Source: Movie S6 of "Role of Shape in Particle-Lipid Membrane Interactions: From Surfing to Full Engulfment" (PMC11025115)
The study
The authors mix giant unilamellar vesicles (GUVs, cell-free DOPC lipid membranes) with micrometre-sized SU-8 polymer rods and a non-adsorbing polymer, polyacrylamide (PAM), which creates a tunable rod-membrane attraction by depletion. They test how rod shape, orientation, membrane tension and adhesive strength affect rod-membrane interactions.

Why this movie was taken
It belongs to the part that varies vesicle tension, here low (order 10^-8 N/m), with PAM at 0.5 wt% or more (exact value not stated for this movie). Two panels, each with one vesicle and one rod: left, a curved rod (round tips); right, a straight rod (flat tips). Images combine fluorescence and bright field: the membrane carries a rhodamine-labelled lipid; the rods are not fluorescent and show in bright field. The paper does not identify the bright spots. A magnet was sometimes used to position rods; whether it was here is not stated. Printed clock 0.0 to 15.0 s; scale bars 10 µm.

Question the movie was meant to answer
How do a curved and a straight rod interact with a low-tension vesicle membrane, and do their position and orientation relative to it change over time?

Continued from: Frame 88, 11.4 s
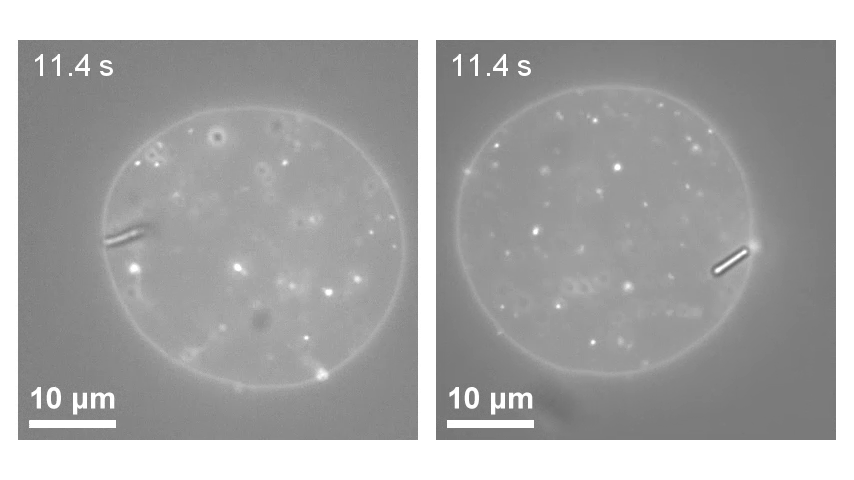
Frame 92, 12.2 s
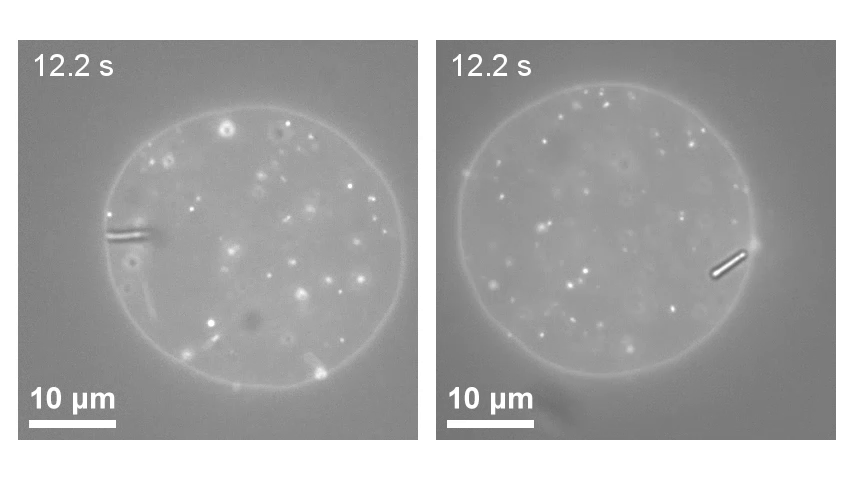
The membrane still holds both rods by their outer tips, and the curved rod continues swinging about its hold without going deeper. Its sharply imaged part turns steadily by about 15°, ending nearly perpendicular to the vesicle wall. Much of the turn comes from the outer tip sliding roughly 0.7 µm along the bilayer, while the blurred inner end moves less. A fluid neck could allow both movements, but would not itself supply the drive; thermal forces probably do, with a magnet not excluded. The blur suggests the rod remains tilted out of the focal plane.

A strand several micrometres long becomes clearer in the lumen below the rod. It was faintly visible at the start, so it is probably a lipid tube moving into focus, not one the rod has just pulled out.

The straight rod keeps its angle and shifts only a few tenths of a micrometre from the rim spot. Its hold therefore persists, though neither a connecting neck nor a membrane coat is resolved.

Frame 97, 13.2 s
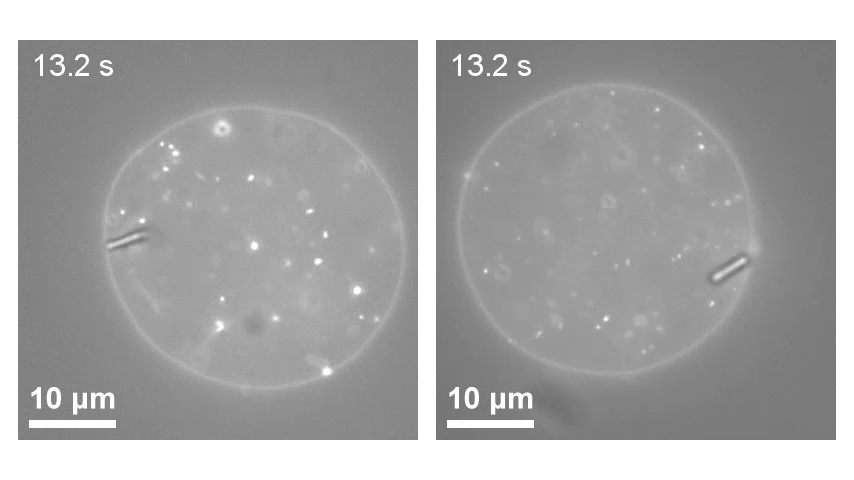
The membrane still holds both rods by their outer tips, with no further entry, and the curved rod's hold keeps moving along the bilayer. Its outer tip slides back about 1.2 µm along the wall while its blurred inner end stays nearly in place. The rod turns unevenly, first about 5-10°, then to about 20° near 13.0 s, before swinging slightly back. This reversal suits thermal swinging about a mobile neck better than steady torque, though a magnet is not excluded.

The lower stub slides roughly 0.8 µm around the vesicle in the same sense, so slow vesicle rotation may contribute to the tip's drift. That amounts to only about 3°, too little to explain the rod's turn. The long strand below the rod also swings as it drifts, as a flexible lipid tube could.

The straight rod turns only a few degrees, but its outer tip creeps about 0.7 µm along the wall, away from the rhodamine-bright spot, which stays nearly in place and fades. The spot and the rod's hold therefore need not be the same structure. Its softer image suggests a small focus change; its coat and neck remain unresolved.

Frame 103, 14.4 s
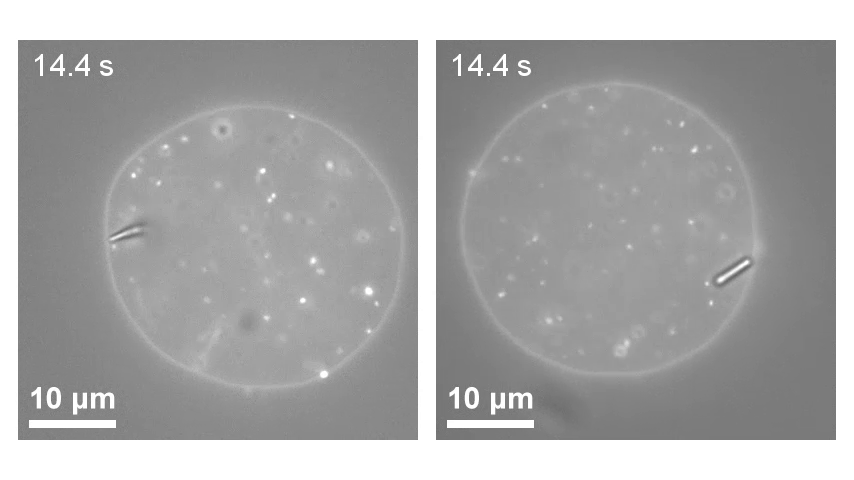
The membrane still holds both rods by their outer tips without further entry, so the tethered state outlasts the fast wrapping by more than seven seconds. The curved rod rocks about its hold by roughly 10°, steepening near 13.4 s and 14.2 s and relaxing each time, while its outer tip moves back about half a micrometre along the wall, reversing part of its previous slide. This lack of a settled angle or direction favours thermal swinging on a fluid neck over steady magnetic torque. Its inner end levels off near 14.0 s, a hint of the arch, but stays blurred, so it probably remains tilted.

The straight rod shifts about half a micrometre at nearly the same angle while its vesicle drifts by a similar amount, consistent with the rod being carried with the membrane, although stage drift could contribute.

In the left vesicle, an inward strand now resolves down to the lower wall, supporting a lipid tube joined to the bilayer. Bodies and strands change sharpness together, so focus rather than growth probably reveals it.

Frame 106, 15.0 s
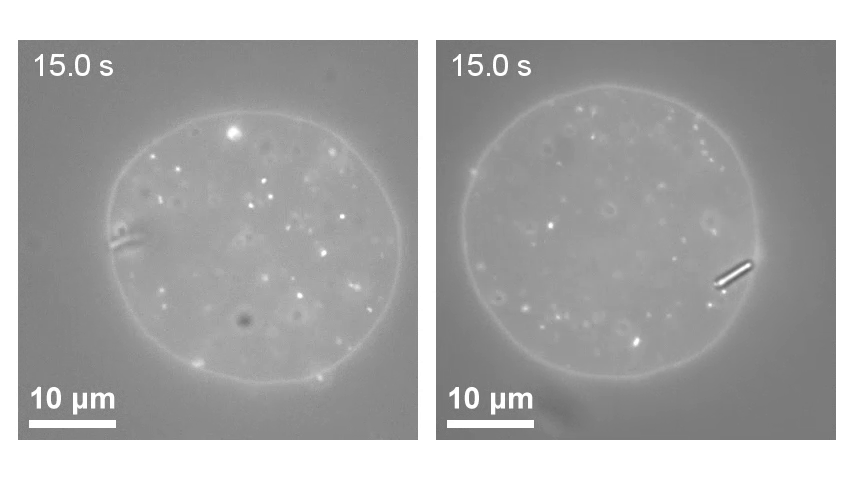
The membrane still holds both rods by their outer tips to the end of the movie, with no further entry or release. The curved rod's tip stays at the vesicle wall, but its image fades, most strongly after 14.8 s. Lumenal bodies, the lower stub's base and the long strand change sharpness too, while the rim's outline shrinks by about 1 µm in height and half that in width. A similar shrinkage at 9.6-9.8 s came with a focus change and reversed, so a focal shift away from the vesicle's widest section could explain much of this, and neither unwrapping nor extra tilt can be inferred. Shape fluctuation may contribute.

The straight rod keeps its angle and shifts about 0.4 µm with its vesicle, as expected of a retained rod. Since 7.8 s its outer tip has crept nearly 3 µm along the wall, so its hold is mobile too.

Overall, both rods entered tip first, then stayed tethered. Only the curved one visibly swung, and only it could show rolling, because a straight rod looks the same as it turns about its length. Adhesion-driven wrapping of slack membrane remains the best explanation, although coat and neck are unresolved. One rod of each kind cannot show that shape caused the difference.

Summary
DOPC bilayers are fluid and, at this low tension, have spare area. Polyacrylamide excluded from closely facing surfaces pushes rod and membrane together, so wrapping pays when the adhesion gained exceeds the cost of bending. Until about 4.4 s both rods stayed outside, tip toward the rim, while the vesicle contours undulated. The straight rod swung about 10° toward the membrane as it reached its rim by 5.6 s, then moved inward obliquely, tip first, until about 7.2 s. The curved rod reached its rim by 6.2 s, then slid in almost completely within about 0.4 s. Both stopped with the outer tip at the vesicle wall and stayed there to 15.0 s, without release. The curved rod rolled and swung about its held end; the straight rod kept nearly the same angle but crept nearly 3 µm along the wall. The movie's own title card calls this engulfment, and adhesion-driven inward wrapping, ending in a neck at the outer tip, explains it best. However, no coat or neck was resolved here, and a magnetic push is not excluded. In the paper's Movie S4, fluorescence-only frames do show labelled lipid along an engulfed rod.

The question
The movie answers this largely. Position clearly changed: both rods were outside at 0.0 s, the straight one touched the rim at 5.6 s, and by 7.8 s both projected inside with one tip at the membrane, as at 11.4 and 15.0 s. Both entered tip first rather than lying along the membrane. Other deep-wrapped elongated particles also often end with the long axis perpendicular to the membrane and one tip wrapped, but those landed side-on first (PMC10372639). Orientation afterwards differed: the curved rod's projected bend reversed soon after entry (6.8-7.4 s) and gently again at 10.4-10.6 s, and it swung about its outer tip through 14.4 s. The straight rod turned several degrees back toward the vesicle's normal as it entered, then only a few degrees; rolling about its own length would not show. The completeness of wrapping and the driving force remain inferred, and single rods cannot establish a shape effect.

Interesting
First, entry was abrupt after seconds of slow approach: about 15 µm/s at its fastest for the curved rod and about 6 µm/s for the straight one. The curved rod's tip overtook a bright lumenal body that probably shifted by only about a micrometre, so entry need not stir the lumen widely. Speeds are fairly certain, the body's identity less so. Faster imaging with lumenal tracer beads, and without a magnet, would test both the drive and the flow.

Second, the held curved rod rolled past edge-on twice, fastest just after entry, while its outer tip slid to and fro along the wall. The neck may be a mobile hinge in the fluid bilayer; wrapped dumbbells also stay joined to their vesicle by a small neck (PMC10214445). Rolling is nearly certain, the neck is not. Confocal imaging of the labelled coat, gel-phase vesicles, or a hypotonic shock, which in Movie S7 drives a wrapped rod back out, could test the connection.

Third, a rhodamine-bright spot appeared beside the straight rod's outer tip after entry, but the tip later crept away until they were about 1.5-2 µm apart, and the spot faded. It could be gathered membrane, a lipid body or scattered light, and the separation weakens the idea that it marks the rod's neck; confidence is low. Fluorescence-only z-stacks, and photobleaching to test lipid exchange with the vesicle, would help distinguish these.

